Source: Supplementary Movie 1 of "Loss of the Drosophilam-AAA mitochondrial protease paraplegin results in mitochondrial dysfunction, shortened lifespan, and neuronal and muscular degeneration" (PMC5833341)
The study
The authors made a CRISPR/Cas9 deletion of the fly SPG7 gene, which encodes an m-AAA protease of the inner mitochondrial membrane, and compared deletion flies with w1118 controls in lifespan, behaviour, tissue structure and mitochondria. Mutations in human SPG7 cause hereditary spastic paraplegia.

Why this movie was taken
It is the w1118 control for the axonal transport experiment; a separate movie shows the mutant. A third-instar larva was opened along the back and its segmental nerve imaged live by confocal microscopy (60x water lens). Mitochondria carry GFP (green; UAS-MITO-GFP driven by CCAP-Gal4); one axon was analysed per larva. Single panel. Frames were taken every 3.25 s, 100 in all; the printed clock runs from 00:00 to 05:21 (min:s, although labelled "s"). Scale bar 10 µm. Which end of the axon is nearer the cell body is not stated for the movie.

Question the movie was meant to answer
How do mitochondria behave in a control axon over about five minutes: do they move, in which directions, how fast, and do they pause?

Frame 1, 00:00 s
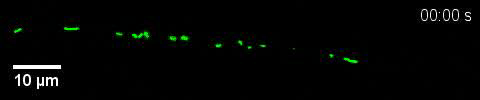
A single CCAP-Gal4 peptidergic axon crosses the larval segmental nerve here, traced only by its GFP-labelled mitochondria; its membrane, microtubules and neighbouring axons are unlabelled. Roughly a dozen mitochondria or small clusters lie in single file over about 70 µm. Some are rods of about 3 µm, others compact bodies of 1 µm or less, and gaps of several micrometres separate many of them. This spacing means that ATP production and calcium buffering are supplied from scattered sites along the axon, and it leaves enough room to follow individual organelles. Closely apposed bodies could be neighbours or one bent mitochondrion, since the resolution cannot separate these.

In fly axons generally, microtubules point plus-end outward: kinesin-1, coupled through Milton and Miro, carries mitochondria toward the terminal, while dynein returns them toward the cell body. Many stay parked for long periods, and moving ones may pause or reverse. Because paraplegin helps maintain inner-membrane proteins, its loss might impair transport indirectly; this w1118 axon supplies the baseline.

One frame cannot reveal which mitochondria are moving, and shape alone does not tell. With the cell-body end unstated, later movements can be called opposite in direction, but not anterograde or retrograde.

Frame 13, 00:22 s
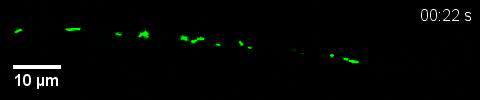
The axon is carrying mitochondria in both directions at once, past parked neighbours. One small mitochondrion covers nearly 7 µm in about 6 s (roughly 1 µm/s), heading toward the isolated 3 µm rod and passing two stationary mid-axon bodies. It then slows, stays nearly still from about 13 to 19 s, and resumes in the same direction. A second, ahead of it, travels the same way at about 0.25 µm/s on average, nearly stalling partway. Farther ahead, next to an arched cluster, one of two closely spaced bodies stays put for 6 s, then moves the opposite way, overlapping its stationary partner and emerging beyond it. The cluster's trailing member also draws in by about 1 µm in that direction.

The opposing travellers then meet. Because they overlap at 19 s, the two bodies seen at 22 s could reflect passing or one reversing, and contact alone does not show fusion.

The fast run is consistent with microtubule motors, and the pauses probably reflect motor detachment, opposing motors or brief anchoring. The outer rods barely shift, so the moving mitochondria are being carried through an otherwise still axon rather than drifting with the tissue.

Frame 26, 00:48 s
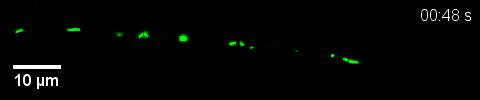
The axon keeps its two-way traffic going, and several travellers converge on one parked mitochondrion. After their encounter, the two opposing travellers separate: one joins this parked body by 25 s, while the other goes on toward the mid-axon pair, the two stationary bodies passed earlier, covering about 6.5 µm in 26 s. It creeps along at about 0.25 µm/s, nearly stalls between 35 and 38 s, then speeds up to about 0.4 µm/s and closes to within 2 µm of the nearer member, still moving. Their separation argues against lasting fusion and favours passing.

From the neighbouring arched cluster, a small mitochondrion peels off at 29 s and reaches the same parked body by 45 s. From the other side, a dim one hovers for 10 s, then disappears by 48 s, probably into that body. It may be the formerly still small mitochondrion, now moving, but overlap with the passing traveller hides its origin.

The resulting compact body could reflect shared anchoring, brief overlap or fusion, which matrix GFP alone cannot distinguish. The outer rods remain parked, so the axon selectively moves only some mitochondria.

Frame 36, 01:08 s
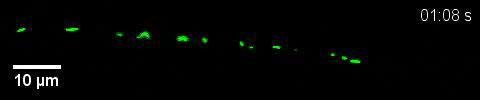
The axon shows that its mitochondria can pass parked neighbours without lasting fusion. The traveller approaching the mid-axon pair overlaps each member in turn and emerges beyond by 61 s, leaving both in place. It covers about 9 µm in 20 s (0.45 µm/s on average), slowing briefly while over the second body. Crowding or a brief tether could explain the slowing, but so could an ordinary motor pause.

The parked body where travellers converged now looks more like a temporary stop. At 51 s a dim mitochondrion appears on its arched-cluster side, runs at about 1 µm/s and merges optically with that cluster by 58 s; it is probably the dim arrival that vanished at 48 s, having passed through. Another leaves the opposite way from 58 s at only about 0.25 µm/s, perhaps the one that came from the arched cluster. Overlap hides both identities.

Opposite travel at different speeds past still neighbours fits motor control of individual organelles.

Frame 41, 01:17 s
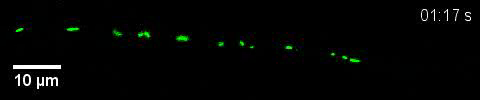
The axon adjusts transport for each mitochondrion separately. The one that crept away from the parked compact body gains speed toward the mid-axon pair, rising from about 0.2 to 0.5 µm/s and covering some 3.3 µm, so its slow start was a phase rather than a fixed speed. More engaged motors, less opposing pull or release of a tether could each explain this. Beyond the pair, the traveller that has just passed it keeps going the same way but slows to a steady 0.27 µm/s or so, closing on a dim, stationary mitochondrion.

Traffic also seems to continue in the opposite direction. At 71 s a small body appears just outside the arched cluster, which has lost its trailing arm, and by 74 s it is no longer separate. The small neighbour then looks larger, so the body probably left the cluster and reached it at about 0.65 µm/s. A return cannot be excluded, because the cluster's arm reappears. The outer mitochondria and the pair stay parked.

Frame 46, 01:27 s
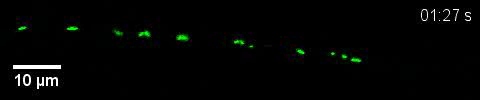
The axon now moves two mitochondria in the same direction, and their speeds change independently. The former creeper keeps its faster pace toward the mid-axon pair, about 0.4-0.5 µm/s until 84 s, then almost stops as it reaches the nearer member, and the two appear joined by 87 s. The previous traveller also slowed over this pair, though over its farther member. A second slowdown here hints at local crowding or a tether, but two cases cannot exclude ordinary motor pauses, and the contact need not be fusion.

Beyond the pair, the leading traveller covers about 2.5 µm, going from roughly 0.2 to 0.3 µm/s and tilting along the axon's slope. It reaches the place of the dim spot I called a stationary mitochondrion, and no clear body is left behind; that spot may be hidden, or may not have been a mitochondrion.

No convincing opposite-direction run occurs in these 10 s. The parked mitochondria on either side shift by no more than about 0.5 µm, so tissue drift does not explain these runs.

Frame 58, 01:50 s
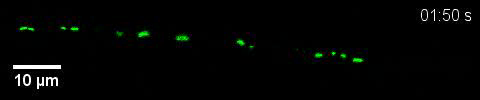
The axon now runs a burst of traffic opposite to the creeping travellers. A small mitochondrion separates from the arched cluster's neighbour by 90 s, hovers until about 94 s and edges on by 97 s, then breaks into a run of about 1 µm/s: it is in open axon at 100 s and merges with the inner side of the next rod by 104 s. Meanwhile that rod has lengthened on its outer side by 97 s, and the body it releases reaches the outermost rod by 110 s, running at about 0.5-0.8 µm/s. A second body leaves the rod's same side by 110 s, probably the new arrival having passed over it. The rod ends shorter, about 1.5 µm against 2.2 µm at first, so it may have hidden a mobile mitochondrion or divided; GFP cannot decide.

The former creeper stays merged with the nearer pair member for all 23 s, so docking, a long pause or fusion is likelier than passing. The leading traveller covers almost 4 µm, stalling from about 94 to 100 s and reaching about 0.35 µm/s at the end while its tilt changes, as if tugged at different points. A faint fixed spot reappears behind it, so my earlier dim spot was merely hidden, though it may not be a mitochondrion.

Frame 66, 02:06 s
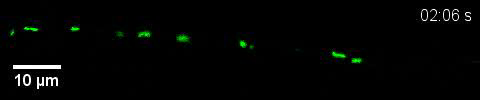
The axon sustains its asymmetric two-way traffic, fast in one direction and slow in the other. The second mitochondrion of the recent burst covers almost 6 µm to the outermost rod by 116 s, at about 0.9 µm/s. It merges optically with the rod, which looks compact at 120 s and longer on its outer side at 123 s; a small body lies beyond it by 126 s. That body is probably one of the two arrivals passing through at about 0.7 µm/s, but it could have entered from outside the field.

At the other end, the leading traveller advances at roughly 0.25 µm/s, nearly stalling from 116 to 120 s against the first of two small, parked mitochondria. It covers that body by 123 s, then seems to span both at 126 s. Stretching along the microtubule tracks while sliding past would explain this, though fusion remains possible.

The former creeper still has not emerged from the mid-axon pair, strengthening the case for docking or fusion.

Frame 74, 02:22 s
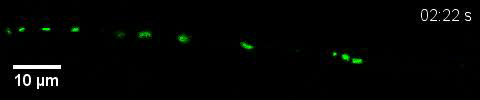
The axon's fast traffic pauses, and bodies that had overlapped now come apart. The outermost rod, already notched at 126 s, separates by 130 s into two shorter mitochondria whose combined length roughly matches its own. One heads inward, the slow travellers' direction, at a steady 0.2 µm/s or so. The other edges outward by about 1.4 µm until 139 s, then backs up slightly. Opposing motors could pull apart end-to-end neighbours or the products of a division; rod, arrivals and the body beyond could be three separate mitochondria, so division is not required. That outer body nearly stalls.

At the opposite end, the first small parked mitochondrion reappears by 130 s, in place, so the leading traveller probably passed it without lasting fusion. It then seems to linger over the second until 139 s, before the combined body shifts by about 0.5 µm.

The mid-axon pair becomes one slanted body by 136 s and stays so, perhaps because the former creeper is sliding toward the farther member; fusion remains possible.

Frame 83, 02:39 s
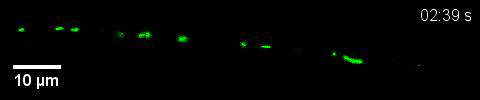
The mid-axon pair releases a mitochondrion, so whatever held it there was reversible. The slanted body resolves by 149 s into a dim mitochondrion that stays put and a brighter rod already 2.5 µm away in the slow travellers' direction. The rod hesitates for one interval, then speeds up from about 0.25 to 0.4 µm/s as it becomes thin and straight. Gradual motor engagement or loss of a tether could explain this. The rod may be the former creeper, which weakens my case for permanent docking. But only two bodies emerge where I inferred three, so it could be the farther member, the two still overlapped, or a fusion product.

Near the outer end, the inward-moving mitochondrion covers about 2.5 µm, then nearly stalls after 152 s, short of the next rod; the dim outer body moves out of view. At the opposite end, the two farther bodies join into a 4 µm curve that stays put, by overlap or fusion. Beyond them, a very faint speck, probably a small mitochondrion, stays nearly still until 149 s, then approaches in the fast direction at about 0.5-1 µm/s, suggesting that this traffic is resuming.

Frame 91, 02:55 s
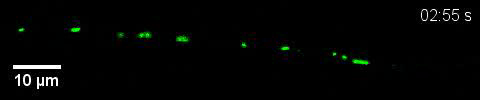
The axon frees another held mitochondrion, and the 4 µm curve now looks like overlap rather than lasting fusion. Its trailing end briefly separates at 162 s, rejoins at 165 s, and is clear by 172 s as a small body that stays where the second parked mitochondrion was. The larger body keeps its rear in place while its front reaches forward, so it elongates from about 2 to 3.4 µm by 175 s. One end may be pulled while the other is held, or two overlapped mitochondria, one of them the leading traveller, may be starting to slide apart. Division of a fused body is not excluded.

The rod released from the mid-axon pair runs at about 0.4 µm/s until 165 s, then drops to about 0.1-0.15 µm/s, tilting as it slows. No bright neighbour lies there, so slowing does not require an encounter; fewer engaged motors or opposing pull would suffice.

Near the outer end, the stalled inward mover restarts and merges optically with the next rod by 165-168 s, without emerging. The speck beyond the curve can still be traced, barely above background, but covers only about 5 µm in 16 s (0.3 µm/s), so it no longer travels fast.

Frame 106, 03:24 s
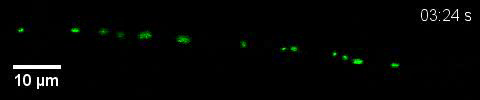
The axon separates overlapping mitochondria at three places, all into the slow travellers' direction. The inward mover emerges from the rod near the outer end: the body lengthens by 185 s and resolves by 191-194 s. One member stays parked while the other runs at about 0.45 µm/s, then slows to 0.15 µm/s. Some 20 s of merging followed by separation suggests a pause in passing rather than lasting fusion.

At the opposite end, the elongated 3.4 µm body splits by 178 s into a 2 µm mitochondrion that stays and a smaller one that slows from about 0.3 to below 0.1 µm/s. Its stretching was therefore probably two bodies sliding apart, though division is possible.

The rod from the mid-axon pair nearly stalls, then between 191 and 194 s becomes a small trailing body and a brighter one about 2 µm ahead, which then stops. With the body left at the pair's site that makes three, matching the pair plus the former creeper. Parting of overlapped neighbours therefore suffices, and would mean that a formerly parked pair member was carried along; fission remains possible. No clear run goes the other way.

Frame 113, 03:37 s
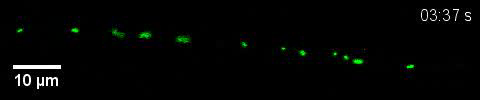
The axon restarts mitochondria that had paused, all in the slow travellers' direction but on separate schedules. The small mitochondrion that split from the farthest parked cluster and had nearly stopped covers about 1.7 µm in one 3 s interval (0.5 µm/s), then slows stepwise to roughly 0.1 µm/s in open axon, with no labelled neighbour to block it. The brighter body from the mid-axon pair stays still until 211 s, then advances at 0.25-0.3 µm/s, leaving its small trailing companion in place. Its stop was therefore a pause, and the two are no longer moving as a unit.

Toward the outer end, the inward mover picks up briefly to 0.3 µm/s, falls to 0.1-0.15 µm/s, and by 217 s touches the dim parked body beside the arched cluster; overlap and fusion cannot yet be separated.

Parked neighbours hold position, so these bursts probably reflect each organelle's changing motor engagement, opposing pull or tethering. No clear opposite-direction run occurs.

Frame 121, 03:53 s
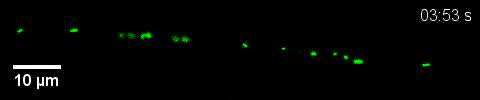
The axon again lets a moving mitochondrion slide past a parked one. The inward mover that touched the dim parked body overlaps it compactly by 227 s, then by 233 s a body emerges about 2 µm beyond, toward the next cluster, at roughly 0.5 µm/s, while a dim one remains in place. Passing is the likeliest reading, since separation so soon argues against lasting fusion, although a brief fusion and division cannot be excluded.

The large parked body nearer the former mid-axon pair resolves into two by 224-227 s, its outer part shifting less than 1 µm against the slow traffic before both stop. This could be overlapping neighbours tugged apart or a division; it is not a run.

The brighter body from the pair advances about 1.2 µm by 220 s, stalls until about 227 s, then creeps on. The farthest traveller covers about 3.4 µm at 0.2-0.3 µm/s, nearly stopping at 224-227 s in open axon. Their partly overlapping stalls may be coincidence, but could also reflect a shared influence.

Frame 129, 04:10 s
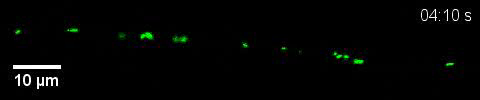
The axon moves three mitochondria in the slow travellers' direction, and a stall recurs where an earlier traveller was held up. The brighter body from the mid-axon pair speeds up from about 0.3 to 0.5 µm/s, slides over the first of the two small parked mitochondria by 243 s and clears it by 246 s, then stops short of the second. The leading traveller also slowed or lingered at these two bodies, so local crowding or tethering gains support, though ordinary motor pauses could still explain both cases.

Just beyond them, and before the newcomer arrives, the next, 2 µm parked mitochondrion resolves by 237 s into two lobes about 1.2 µm apart that both stay put; these could be overlapping neighbours or a division.

The farthest traveller covers nearly 5 µm through open axon in steps of about 0.1-0.5 µm/s, its tilt swinging, perhaps as the pulling motors change. The inward mover joins the arched cluster by 243-246 s and has not emerged; overlap or fusion is possible.

Against this flow, a small body briefly parts from the outer side of the rod near the outer end at 246 s, then is rejoined by 250 s: an abortive departure or a short elastic stretch, not a run.

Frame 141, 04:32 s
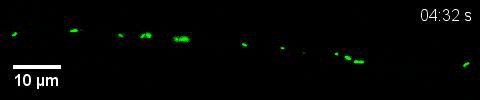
The axon passes the inward mover through another parked cluster, so its joining with the arched cluster was probably a temporary overlap. The cluster sends out a tail toward its larger parked neighbour at 253 s, and a separate mitochondrion emerges by 256 s. It moves at about 0.3-0.4 µm/s and touches the neighbour by about 263 s. By 269-272 s it can no longer be told apart there, either overlapped or fused. Sharper focus at the end rules out using brightness to choose.

At the opposite end, the brighter body from the mid-axon pair merges with the second small parked mitochondrion by 253 s. The combined body shifts by less than 1 µm in 19 s, a third hold-up in this region, which favours crowding or tethering. Yet the farthest traveller also drops from about 0.45 µm/s to below 0.1 µm/s in open axon, then creeps on while its tilt changes, so neighbours are not needed for a stall.

No clear fast run goes the other way; the outermost body edges outward by only about 0.5 µm.

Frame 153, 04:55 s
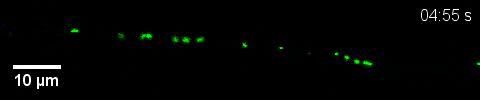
The axon clears two more hold-ups in the slow travellers' direction. The large parked neighbour, where the inward mover was lost, extends on its far side by 289 s and resolves into three bodies at 295 s: the two already seen there, plus one moving off at about 0.2-0.4 µm/s. Passing is again likelier than lasting fusion.

At the crowded site, the combined body leaves the second small mitochondrion in place, overlaps the next, two-lobed parked one from about 279 s, and two bodies are visible by 292-295 s. The one ahead is the longer. It could be the formerly parked mitochondrion set moving, or the traveller with one of its lobes. The farthest traveller reaches the edge of the field after a brief 0.3 µm/s step.

Fast traffic probably resumes the other way: a very faint speck runs past the outer rod at about 0.7 µm/s from 279 to 289 s, then slows. Its steady progress suggests a small or out-of-focus mitochondrion. The outermost body, edging the same way, disappears by 289 s, probably leaving the field.

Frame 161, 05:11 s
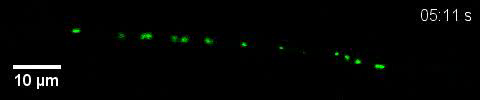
The axon moves a body away from the crowded site while its compact neighbour stays put. The longer, 2 µm body pulls away in the slow travellers' direction; it could be a formerly parked mitochondrion set moving, a traveller that has passed, or both still overlapped. It covers about 2.6 µm in uneven steps, up to roughly 0.3 µm/s between 302 and 305 s, then drops below 0.1 µm/s in open axon, another stall without a labelled obstacle.

The inward mover freed from the large parked neighbour creeps about 1.7 µm the same way, slipping back by about 0.4 µm near 305 s. Meanwhile the outer of the two bodies it left behind shifts about 1 µm the opposite way by 302 s, then returns within one interval by 308 s. Competing motors or an elastic tether could explain these reversals.

The farthest traveller has left the field by 302 s. No fast run is seen, so the fast traffic remains intermittent.

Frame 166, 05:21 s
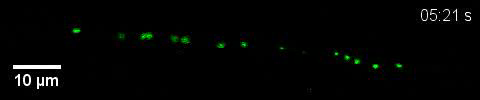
The axon ends the movie by separating one moving unit into two independently behaving mitochondria. The 2 µm body, with at most a hint of two lobes beforehand, comes apart by 315 s. Its front member runs on in the slow travellers' direction at about 0.3-0.4 µm/s, while its rear member stops and slips back about 0.3 µm. This could be fission under motor pull or two end-to-end mitochondria parting. Three bodies now lie beyond the second small parked mitochondrion, matching the traveller plus the two lobes seen there earlier, so no further division is required. The slight recoil suggests released tension, but matrix GFP cannot settle which.

The inward mover shifts from creeping to about 0.4 µm/s until 318 s, then almost stops in open axon, nearly 5 µm short of its next labelled neighbour. The other mitochondria stay parked, and no fast opposite run appears.

Over five minutes this control axon shows a largely parked population with two-way, stop-and-go traffic: mostly 0.1-0.5 µm/s one way, and intermittent runs up to about 1 µm/s the other.

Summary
This control axon keeps many mitochondria parked along its length while moving others past them in both directions, probably with microtubule motors, though these are unlabelled. By 00:22 opposite-moving mitochondria meet, and by 01:08 one has passed both members of the mid-axon pair. From about 01:27 to 02:06 a burst of fast traffic runs toward the outermost rod while slower travellers head the other way. That rod separates in two by 02:10. From 02:29 to 03:14 several held or merged bodies come apart, and slow traffic dominates afterwards. Between 03:50 and 04:55 the inward mover passes successive parked clusters, and the farthest traveller leaves the field by 05:02. A 2 µm moving body separates in two by 05:15. Parked sites hold position within about 0.5-1 µm, so drift does not explain the runs. Each mitochondrion starts, slows and stalls on its own schedule, which suggests local control by motors and tethers.

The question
The movie answers partly. Movement, two directions and pausing are clear. One direction runs mostly at 0.1-0.5 µm/s (00:48-01:27; 03:37-05:21); the other is intermittent, with runs at about 0.5-1 µm/s (00:00-00:06, 00:51-00:55, 01:37-02:06, probably 02:29-02:39 and 04:39-04:49) but also slower movement near 0.25 µm/s (00:00-00:22). Pauses last from one interval to tens of seconds, beside neighbours (01:27-02:29) and in open axon (03:44-03:47, 04:32, 05:11). Many mitochondria stay parked throughout. Anterograde and retrograde cannot be assigned because the cell-body end is unstated. Speeds are approximate, 3.25 s sampling misses brief reversals, and overlap breaks identities. One control axon cannot establish typical values or the effect of losing paraplegin.

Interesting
1. The fastest runs go one way and most slower traffic the other, and the fast bodies are often small and dim. Motor type or cargo size could explain this. Confidence in the asymmetry is moderate: few mitochondria run fast, some move slowly the same way, and sightings from 00:00 to 02:06 line up so that several could be one mitochondrion pausing at successive parked bodies. Test with EB1-GFP to orient microtubules, kinesin or dynein knockdown, and kymographs from many axons.

2. Travellers repeatedly linger at the mid-axon pair and the small parked mitochondria, then usually emerge. Crowding or tethers may slow them, and brief fusion could exchange contents. I am moderately confident of the hold-ups, less so of a site effect, given stalls in open axon. Test with photoactivated matrix GFP, microtubule labelling and mapped pause sites.

3. Rods of about 3 µm at 00:00 have given way to mostly compact bodies by 05:21, with stretching and recoil at 05:15. This could be motor-assisted fission, parting neighbours, changed orientation, or imaging or dissection stress. At the mid-axon pair, three bodies went in and three came out, which favours parting there; the parked body that became two-lobed at 03:57 is a better candidate for division, but may have been two from the start. Confidence is low. Test with an outer-membrane marker, Drp1 inhibition, lower light dose and intact larvae.

